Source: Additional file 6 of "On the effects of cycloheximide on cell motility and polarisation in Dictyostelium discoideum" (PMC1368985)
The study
The authors treat Dictyostelium amoebae with cycloheximide, an inhibitor of protein synthesis, and test uptake of fluid, membrane and particles, cell movement, and the distribution of signalling and actin markers.

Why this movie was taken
It is the cycloheximide-treated half of a pair; the other movie shows untreated cells. Aggregation-competent Ax2 amoebae expressing CRAC-GFP settled on a chambered coverglass for 10 minutes, were kept in 2 mM cycloheximide for 1 hour, then were challenged, still in the drug, with a micropipette containing 1 µM cAMP, a chemoattractant. The pipette comes in from the right. CRAC is a PH-domain protein that can be recruited from the cytoplasm to the plasma membrane by phosphoinositide signals. Single panel: green is CRAC-GFP, merged with the DIC image, which appears blue in this file (the paper calls it grey). Confocal sections, 60× objective, one frame every 2 s; the printed clock runs from 0 to 3 min 38 s. Scale bar 11 µm.

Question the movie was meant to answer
How is CRAC-GFP distributed in a cycloheximide-treated cell over time, in relation to the position of the cAMP pipette?

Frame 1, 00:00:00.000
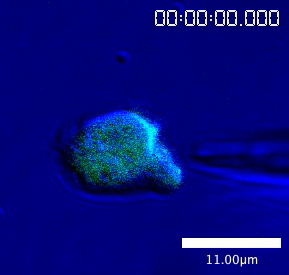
This amoeba is built to read a cAMP gradient with proteins it already holds. In aggregation-competent Dictyostelium, cAMP receptors spread over the surface activate G proteins and Ras. PI3-kinase then makes PIP3 on the up-gradient membrane, while PTEN removes it elsewhere. CRAC's PH domain binds PIP3, so CRAC-GFP leaving the cytosol for the cortex reports where that signal is active, and CRAC itself helps activate adenylyl cyclase. Actin assembly normally pushes out a pseudopod in the same region. After an hour in cycloheximide the cell cannot replace short-lived proteins, so the experiment asks whether gradient sensing, and the polarity and movement that follow it, survive without new synthesis.

The cell already looks asymmetric at clock zero. Much of the CRAC-GFP is still cytosolic, filling the body as a mottled haze, but a crescent about 2.5 times brighter than the cytosol lies along the pipette-facing shoulder, with a weaker patch at the end of a blunt projection whose tip lies within about 2 µm of the pipette. The rear cortex shows no such enrichment. This suggests PIP3 is being made toward the source. Because the pipette is already in place, the frame cannot show whether cAMP induced this polarity or the cell had it beforehand.

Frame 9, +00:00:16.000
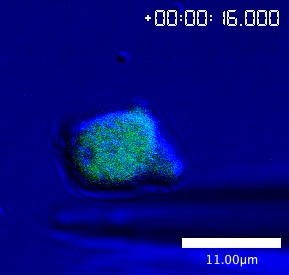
The cell is dismantling its old front signal now that the cAMP source has moved. Between about 2 and 10 s the pipette is taken from the projection and settles beside the opposite flank, with its tip near the former rear but still out of focus. CRAC-GFP leaves the shoulder crescent mostly between 6 and 12 s and thins out in the projection, while the cytosolic signal rises by about 20%. The cell's total signal in the section hardly changes, as expected if CRAC is released from the membrane rather than lost from view. The DIC highlight stays on that edge as the fluorescence fades.

Probably PI3-kinase activity fell there as receptor occupancy dropped, and PTEN and other phosphatases cleared the existing PIP3, which needs no new protein. A slight focus shift could add to the loss in the thin projection. The projection keeps its shape, so the cell's form outlasts the lipid signal. No clear CRAC crescent has yet formed on the side nearest the tip: the old front is fading before a new one is visible.

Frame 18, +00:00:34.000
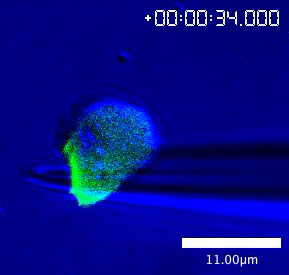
The cell has built a new front at its former rear, reversing polarity without making new protein. CRAC-GFP begins to gather on the cortex facing the pipette at about 24 s, forms a strong crescent by 26 to 28 s, and dims by about a third in the cytosol, so an existing pool is being redistributed. PIP3 is probably being made there by PI3-kinase downstream of occupied cAMP receptors.

The membrane under the crescent pushes out a little over 2 µm toward the pipette between 24 and 32 s, presumably by actin assembly, which is not labelled here. From 20 to 22 s the old projection is withdrawn into a rounded rear that carries no CRAC, perhaps through myosin II contraction. Recruitment, the first advance and the withdrawal all begin within one or two frames, so the movie does not resolve which comes first.

The tip had been beside this flank since about 10 s but reached the cell's focal plane only at 20 s. The lag is therefore about 4 s if lowering the pipette delivered the stimulus, and up to 14 s if it did not. By 34 s the pipette has shifted again, and the crescent still covers the flank facing its tip.

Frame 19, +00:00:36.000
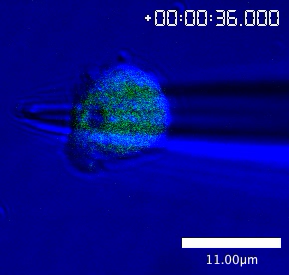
The cell is probably being carried by the pipette here rather than crawling. Its body shifts about 4 µm in 2 s, in the same direction as the pipette, whose shaft overlaps it. Chemotaxing Dictyostelium usually cover only a fraction of a micrometre in that time. A nearby particle stays in place, so the stage did not simply move.

The CRAC-GFP crescent disappears in the same step, leaving a mottled cytosolic signal around a dark, CRAC-free compartment, a vacuole or the nucleus. The earlier front took several seconds to fade and brightened the cytosol as it went. Here the cytosol also dims, by about 15%, and about a third of the cell's signal leaves the section, so release of CRAC into the cytosol does not explain the loss. The cell has likely tilted or lifted, taking the front out of the confocal section: a dim, blurred lobe remains at the former front with only a speck of CRAC. The tip now lies beyond the neighbouring flank, where no new crescent has formed yet.

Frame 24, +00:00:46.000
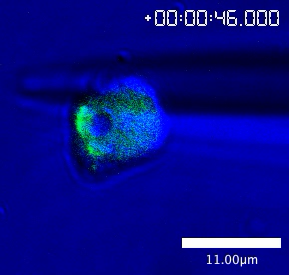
The cell builds a third front, now on the flank facing the pipette tip's latest position. CRAC-GFP stays mostly cytosolic through 38 s, gathers as specks on that cortex at 40 s and forms a strong crescent by 42 s. The cell and tip stay nearly still and equally sharp meanwhile, and the cortex gains far more signal than the cytosol, so this is mainly recruitment rather than refocusing. The lag is roughly 4 to 6 s after the tip arrived. Receptors, G proteins, Ras and PI3-kinase already in the membrane are probably being reused to make PIP3 wherever cAMP is highest, so repeated reorientation needs no new protein.

The opposite cortex stays free of CRAC, and no clear pseudopod has followed the crescent. As the pipette lifts out of focus at 44 s, the cell body springs back by about 0.7 µm toward where it had been, which supports the idea that the shaft had pushed it. The pipette then shifts sideways, yet the crescent persists as two patches. That fits the slow fading of the first front: existing PIP3 probably takes several seconds to clear.

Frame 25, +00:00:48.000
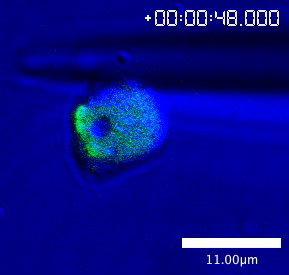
The cell keeps its third front in place while the cAMP source moves again. CRAC-GFP still marks the same flank in two patches joined by weaker signal, although the out-of-focus pipette has shifted about 2.5 µm further sideways, so its tip now lies off one end of the crescent rather than facing its middle. PIP3 there is clearly not cleared within 2 s. Either existing lipid is outlasting the stimulus, or enough cAMP still reaches this flank to keep PI3-kinase active; the frames cannot separate these, because the gradient itself is invisible.

No new CRAC patch has formed on the cortex nearest the tip, but the earlier responses took about 4 to 6 s, so this is not yet a failure to reorient. The cell body and the dark CRAC-free compartment barely move, and no pseudopod extends from the crescent. Cytosolic CRAC rises by about 8%, but the whole section brightens by nearly as much while the crescent holds its strength. This fits the body settling back into the section better than CRAC leaving the membrane.

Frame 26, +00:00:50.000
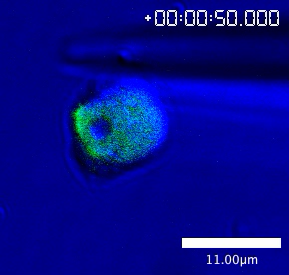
The cell is starting to take down its third front. The CRAC-GFP crescent is thinner and dimmer, and its lower patch, farther from the tip, has weakened most. The cytosolic signal is slightly stronger, which fits CRAC coming off the membrane. PIP3 there is probably being broken down by PTEN and other phosphatases faster than PI3-kinase replaces it. The pipette, still out of focus, has been drawn back about 5 µm along its axis. In the plane of the image this brings its tip nearer the cell, from about 8 to 6 µm, but turns it away from the crescent toward the adjoining flank, so cAMP at the old front has probably fallen.

The brightest remaining CRAC sits at the corner of the flank nearest the tip. That could mean the gradient still sustains PIP3 there, or simply that this patch was strongest to begin with. No separate crescent has formed on the cortex beside the shaft, and no pseudopod has extended. The dark compartment remains sharp and in place, so a large focus shift is unlikely to explain the fading.

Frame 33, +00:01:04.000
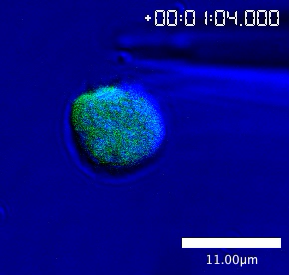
The cell clears its third front and starts a weak fourth one on the neighbouring flank, which now faces the tip. The old crescent is gone by about 54 s, apart from a patch at its corner. By then the out-of-focus pipette has been drawn back another 5 to 6 µm and stays put, its tip about 3 to 4 µm from this flank. From 56 to 58 s CRAC-GFP rises along the tip-facing cortex, from about half the cytosolic level, where the opposite cortex stays, to about equal to it, and holds there to 64 s. PI3-kinase is probably restarting where cAMP is now highest, but only weakly.

The corner swells into a rounded lobe that carries some of this CRAC, and the notch between it and the upper body fills in, so the tip-facing edge advances by roughly 1 µm. This is probably a broad, weak protrusion, although cortical relaxation could contribute. The opposite edge, left over from the second front, smooths out and the cell becomes rounder.

The dark compartment vanishes between 52 and 54 s while the cell outline barely changes. That favours a contractile vacuole discharging over a nucleus, though movement out of the section remains possible.

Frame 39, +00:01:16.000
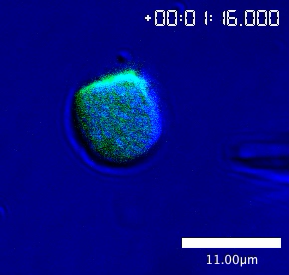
The cell now turns its weak fourth signal into a clear front facing the pipette, and this time the front advances. CRAC-GFP on the tip-facing cortex intensifies from 66 s, as the tip sharpens into focus, and forms a strong crescent by 68 to 70 s while the cytosol dims. Lowering the pipette probably raised cAMP there enough to drive PI3-kinase harder. The cortex pushes out by about 1 to 2 µm over the interval, a plausible crawling speed for Dictyostelium, and a short spike at one end merges into the broader front. Actin assembly probably drives this, while the CRAC-free rear retracts by only about 0.6 µm.

From 72 s the pipette is withdrawn, ending about 8 µm from another flank, yet the crescent persists and extends around the adjacent corner. Slow PIP3 clearance or residual cAMP could sustain it. The final pipette shift is too recent to judge reorientation.

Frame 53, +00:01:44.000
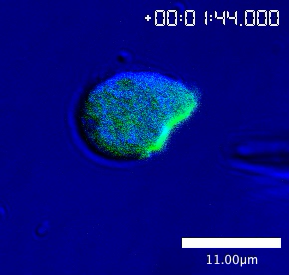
The cell turns its front by roughly 130 degrees toward the stationary pipette, reusing its old leading corner. The fourth crescent dims by 80 s and is gone from its original cortex by 86 s, leaving CRAC-GFP mainly cytosolic. A ragged projection grows from the corner between old and new fronts. CRAC first lines its pipette-facing side and the neighbouring flank at about 86 s, is strong by 88 to 90 s, and stays there to 104 s. The extension around the corner in my last note was probably the start of this turn.

The projection gains about 4 µm, mostly between 80 and 94 s, presumably through actin assembly, and the CRAC-free rear follows by about 1 µm. It is blurred until about 84 s, so part of its early growth may be a raised lobe settling into the section. Here protrusion seems to begin before the strong crescent, so the two need not follow a fixed order. CRAC takes about 8 to 10 s to appear after the tip arrives, slower than before, perhaps because the source is farther away. The crescent lines a concave edge that shallows after 94 s; it resembles a macropinocytic cup, but no closure is visible. Sensing and protrusion thus still work in the drug.

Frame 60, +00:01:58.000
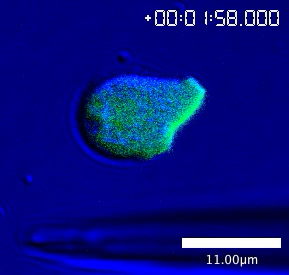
The cell keeps pushing its turned front toward the steady pipette until 114 s, then begins to lose part of it as the source leaves. CRAC-GFP lines the pipette-facing edge throughout, so PIP3 synthesis there is probably outpacing breakdown. The main projection gains roughly 1 µm and broadens into a blunt, squared face. At the other end of the crescent, the cortex draws out a second point by 112 s. Actin is probably assembling at both ends of the signalling zone. The edge between them stays concave without closing, so a completed macropinosome is still not supported. The rear barely follows, so the cell is lengthening more than crawling.

The pipette shifts sideways by 116 s, and by 118 s its tip lies well beyond the opposite, rear end. The second point blunts and its CRAC weakens by then, but the crescent along the main projection persists. No new front marks the rear; with only about 2 s since that jump, this matches earlier lags.

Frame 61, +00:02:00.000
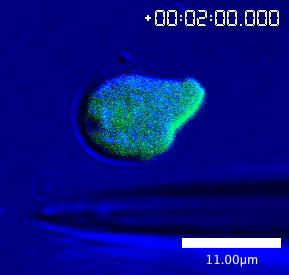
The cell is beginning to shut down its turned front now that the cAMP source lies off its rear. CRAC-GFP still lines the concave edge and main projection, but the band is somewhat thinner and less intense. The cytosolic haze, especially in the projection, looks slightly brighter, which fits CRAC coming off the membrane as PIP3 breakdown starts to outpace synthesis. The change is small for one 2 s step, so this is tentative.

The projection's squared face rounds off and the second point flattens further, suggesting that actin-driven pushing has stopped there and cortical tension is smoothing the edge. The cell body and rear stay put.

The pipette has moved about 3 to 4 µm closer, with its tip now roughly 9 to 10 µm from the rear flank. No CRAC crescent marks that flank or the cortex beside the shaft. Earlier fronts took about 4 to 6 s or longer to appear, so this is not yet a failure to reorient.

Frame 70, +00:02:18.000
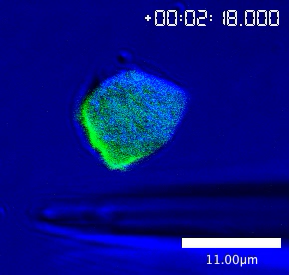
The cell reverses its polarity again, turning its former rear into a fifth front facing the steady pipette. CRAC-GFP has nearly left the old concave edge by 124 s and brightens the cytosol, confirming the shutdown suspected in my last note. It first gathers weakly on the cortex between tip and shaft at 126 to 128 s, then forms a strong crescent by 132 s. The old signal thus fades before the new one is clear. By 136 s the crescent has spread along the flank facing the tip, probably as PI3-kinase tracks the highest cAMP, while the distant cytosol dims. This edge lies on the dark side of the DIC shading, so the signal is real recruitment.

A small point appears with the first CRAC, and the new front advances about 1 to 2 µm, presumably by actin assembly. The old projection shortens by about 2 µm, perhaps through myosin II contraction. The dark rear compartment disappears between 128 and 132 s, possibly a contractile vacuole discharging.

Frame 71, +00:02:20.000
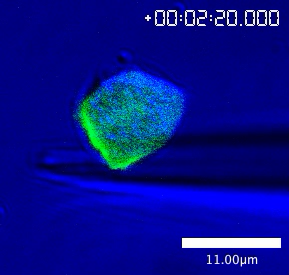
The cell holds its fifth front steady while the cAMP source jumps closer. The pipette shifts about 5 µm sideways, bringing its tip to roughly 6 µm from the CRAC-lined flank, which it now faces more squarely. CRAC-GFP still forms a strong band along that flank and around the corner, and the opposite cortex remains free of it. The existing front already points roughly the right way, so PI3-kinase probably needs only to keep making PIP3 there rather than start a new patch.

CRAC on the short arm beside the shaft looks marginally thinner, but this is too small a change to call a retreat from that side. The lower cytosol looks greener mainly because the shaft now shades the DIC image there, so it is weak evidence for CRAC release. The cell outline barely changes and no new pseudopod appears. Unlike at 36 s, the overlapping shaft does not carry the cell along, so it probably lies in another plane.

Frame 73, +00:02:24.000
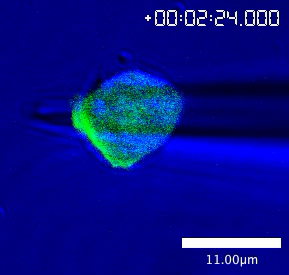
The cell keeps its fifth front running and shifts its strongest activity along the flank as the cAMP source comes closer. The pipette moves about 1.5 µm sideways by 142 s and another 4 µm by 144 s, so its tip now lies about 4 to 5 µm from the upper end of the crescent. There the CRAC-GFP band thickens and the cortex bulges outward by nearly 1 µm, while CRAC at the lower corner and along the short arm dims. PI3-kinase activity is probably rising where receptors sense most cAMP and falling at the far end, so the cell steers an existing front instead of starting a new one. This takes only 2 to 4 s, faster than the full reversals.

Actin assembly presumably drives the bulge. The lower corner stays in place, so the crossing shaft is not dragging the cell. The opposite corner looks rounder, perhaps from early rear contraction, but the shaft's shadow there makes this uncertain and accounts for much of the banding in the cytosol.

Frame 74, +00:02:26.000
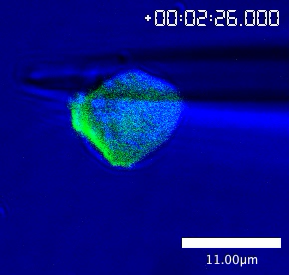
The cell keeps its fifth front on the same flank, and still strengthens it at the upper end, while the cAMP source slides past that end. The pipette moves almost 4 µm sideways, still out of focus, so its tip now lies about 6 µm beyond the bulging corner and no longer faces the crescent squarely. CRAC-GFP thickens further near that corner, by roughly a fifth relative to the cytosol, while the short arm at the far end fades. PIP3 has therefore not begun to clear within 2 s of the move, as after earlier jumps; the rise is probably a continuing response to the tip's previous, closer position.

The small lobe at the bulging corner stands out slightly more on its tip-facing side, but it carries only about as much CRAC as the cytosol and has gained well under 0.5 µm. It could be where the front will turn next. No CRAC crescent has formed on the flank beyond that corner, and the interval is too short to call that a failure. The rounded opposite corner has not retracted further, so rear contraction remains unsupported.

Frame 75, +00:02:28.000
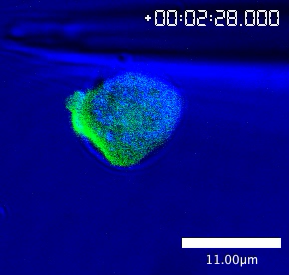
The cell keeps its fifth front on the same flank while a small lobe at its upper corner grows toward the departing cAMP source. The pipette moves another 5 µm or so sideways, leaving its tip roughly 10 µm from the lobe. CRAC-GFP still forms a strong band along the old flank, so PIP3 there has outlasted about 4 s of poorer alignment, either because existing lipid clears slowly or because enough cAMP still arrives.

The lobe gains only about 0.3 to 0.5 µm but is now set off from the crescent by a notch, which supports the earlier suggestion that the cell might turn here. Its CRAC is spread through the lobe rather than drawn as a sharp cortical line, but it has risen to about 1.25 times the level of the cytosol. That favours a young, probably actin-driven pseudopod with PIP3 on its surface over a bleb filled only with cytosol. No crescent lines the cortex beyond it.

With the shaft's shadow gone, the opposite corner is clearly rounded and free of CRAC, but it has barely retracted.

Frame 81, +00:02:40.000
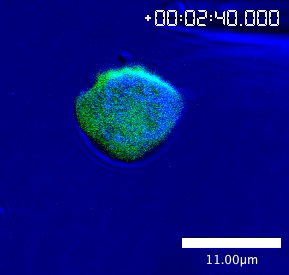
The cell abandons its fifth front and builds a sixth on the opposite side, again facing the cAMP source. The pipette is drawn away by 150 s, reappears beyond the far shoulder by 152 s, then stays nearly still. CRAC-GFP leaves the old flank mainly between 150 and 156 s and brightens the cytosol, probably because PIP3 breakdown now outpaces synthesis. It first lines the cortex beyond the notch faintly at 156 s, is clear by 158 s, and by 160 s forms a strong crescent spreading down the tip-facing flank. This lag of about 4 to 6 s matches earlier responses, so repeated reversals have not visibly slowed the signalling machinery.

The new edge advances by less than 1 µm with a ruffled outline, presumably through actin assembly, while the old front retracts about 1 µm. The small lobe shrinks into the body instead of becoming the new front, so my suggestion that the cell might turn there did not hold once the source jumped.

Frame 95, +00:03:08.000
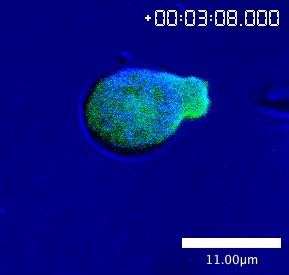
The cell steers its sixth front into a true pseudopod aimed at the relocated cAMP source. CRAC-GFP strengthens along the shoulder until 164 s. By 170 s the pipette faces the crescent's near end, where a small point appears. This grows about 3 µm by 178 s, then mainly broadens to nearly 5 µm. Actin assembly presumably drives it, although its blurred outline at 174 s suggests that some widening reflects the pseudopod settling into the section.

CRAC fades from the far shoulder as the pseudopod grows and is gone there by 184 s, so PIP3 synthesis has probably become confined to the side sensing most cAMP. The pseudopod is bright throughout at first; by 188 s CRAC is strongest at its tip and lower edge. A thin spike there comes and goes.

Forward extension then stalls with the pipette still about 5 to 6 µm away. The CRAC-free rear rounds up and retracts about 1 µm, perhaps through myosin II contraction. The drug-treated cell thus still couples sensing to polarised protrusion.

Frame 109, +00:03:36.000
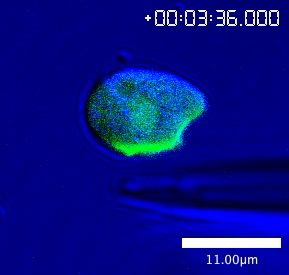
The cell rotates its front from the pseudopod to the flank beneath it, making a seventh front that follows the cAMP source in steps. By 198 s the pseudopod has broadened at its base and merged into a tapered shoulder, while CRAC-GFP sharpens along its lower edge and onto the concave edge below, before the pipette has moved. The pipette shifts toward that side by 202 s, and by 206 s CRAC lines the whole concave edge and a small point at the lower corner. Between 206 and 212 s the tip moves in quickly to about 3 to 4 µm from the lower flank. CRAC spreads onto that flank at 210 s, is strong at 212 s and thickens by 216 s. This is quicker than the full reversals, probably because an active front already lay next to it.

The corner pushes out about 1 to 2 µm, presumably by actin assembly. CRAC fades from the pseudopod and distant cytosol, and the pseudopod retracts by under 1 µm. PIP3 production is probably spreading from the old front's edge while the far side shuts off. After more than 3.5 minutes of reorienting in the drug, existing proteins still support rapid redirection, although the cell has made little net progress.

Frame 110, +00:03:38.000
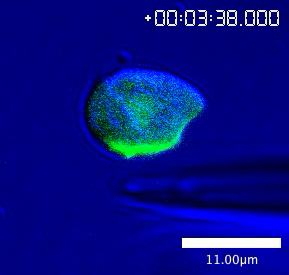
The cell concentrates its seventh front at the point nearest the cAMP source, while the pipette stays still. The CRAC-GFP band thickens around the lower corner facing the tip and reaches slightly farther toward the rear. It thins and dims along the concave edge that leads back to the old pseudopod. PI3-kinase is probably making PIP3 fastest where receptors sense most cAMP, while breakdown gains on the older side. The small point sharpens but advances only about 0.2 to 0.3 µm, so new actin-driven protrusion is suggested rather than established. The concave edge flattens and the pseudopod looks slightly blunter, continuing its slow withdrawal. As the surrounding cytosol dims, a central patch of CRAC-GFP holds its brightness and stands out; it could be a slowly exchanging pool, perhaps the nucleus, but nothing here marks it.

The movie ends with CRAC facing the pipette, as it has after most relocations, usually within seconds. In this cell, an hour in cycloheximide has left directional PIP3 signalling and local protrusion working on existing proteins. Whether they are slower or weaker than normal needs the untreated movie, and sustained crawling was hardly tested because the source kept moving.

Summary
The cell reads cAMP with proteins it already has: receptors probably activate PI3-kinase locally, PIP3 recruits CRAC from the cytosol, and actin, unlabelled here, presumably pushes the marked cortex outward. At 0 s CRAC-GFP marks the pipette-facing shoulder. As the source moves, that front fades by about 12 s and a new one forms at the former rear by 28 s. At 36 s the pipette apparently carries the cell about 4 µm and tips the front out of the section. A third front appears at 42 s and is mostly cleared by 54 s. A weak fourth begins at 56–58 s, becomes strong at 68–70 s, advances, and turns toward the pipette by 88–90 s. The cell then reverses by 132 s and again by 160 s, steers that sixth front into a pseudopod by 178 s, and redirects to a seventh front from 206 s to the end at 218 s. New CRAC usually appears about 4–10 s after the tip arrives and is strong a few seconds later, with CRAC returning to the cytosol between fronts in the full reversals. Protrusions reach about 1–5 µm, but after the carriage the cell body moves only about 4 µm net in nearly 3 minutes, so the cell reorients repeatedly and makes little progress.

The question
CRAC-GFP is cytosolic with a cortical crescent that usually faces the pipette and follows it around the cell within seconds. The movie answers this clearly for one cell. The 0 s and 218 s frames show CRAC facing the tip. The 48, 118 and 146 s frames catch the crescent still on its old flank just after the pipette moved; CRAC later appears near the new tip position from about 56, 126 and 156–158 s. The gradient is invisible, the pipette is sometimes out of focus, and the cell's signal in the section drifts upward, so brightness is best compared within a frame. The untreated cell in the paired movie also moves its CRAC crescent to each new tip position, with lags of roughly 8–18 s, so this pair gives no sign that the drug slows redirection. That cell is less round and extends larger pseudopods. With one cell per condition and different pipette paths, a modest effect of the drug cannot be excluded.

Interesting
First, in the clearest reversals (about 6–28, 120–132 and 150–160 s), the old front fades before the new one is strong. Fronts may compete for a shared component, or the cAMP may simply drop between positions. I am moderately confident of the order, not the cause. Imaging dye in the pipette alongside CRAC and active Ras, then using two pipettes, would test this.

Second, a CRAC crescent does not always bring protrusion: the third front has almost none, whereas the turn at 80–94 s seems to start protruding before its strong crescent. Actin may have separate triggers, or front lifetime may matter. My confidence is low to moderate, since one section misses height and the early projection is blurred. Volumetric imaging of CRAC and an actin reporter would test it.

Third, a dark compartment visible from about 20 s vanishes at 52–54 s, and another, visible at the rear from about 80 s, vanishes at 128–132 s. This could be contractile vacuole filling and discharge continuing in the drug; in other work the contractile vacuole moves to the rear of polarised Dictyostelium (PMC9344532). Confidence is low because each may leave the section; a vacuole marker such as dajumin-GFP and z-stacks would decide.

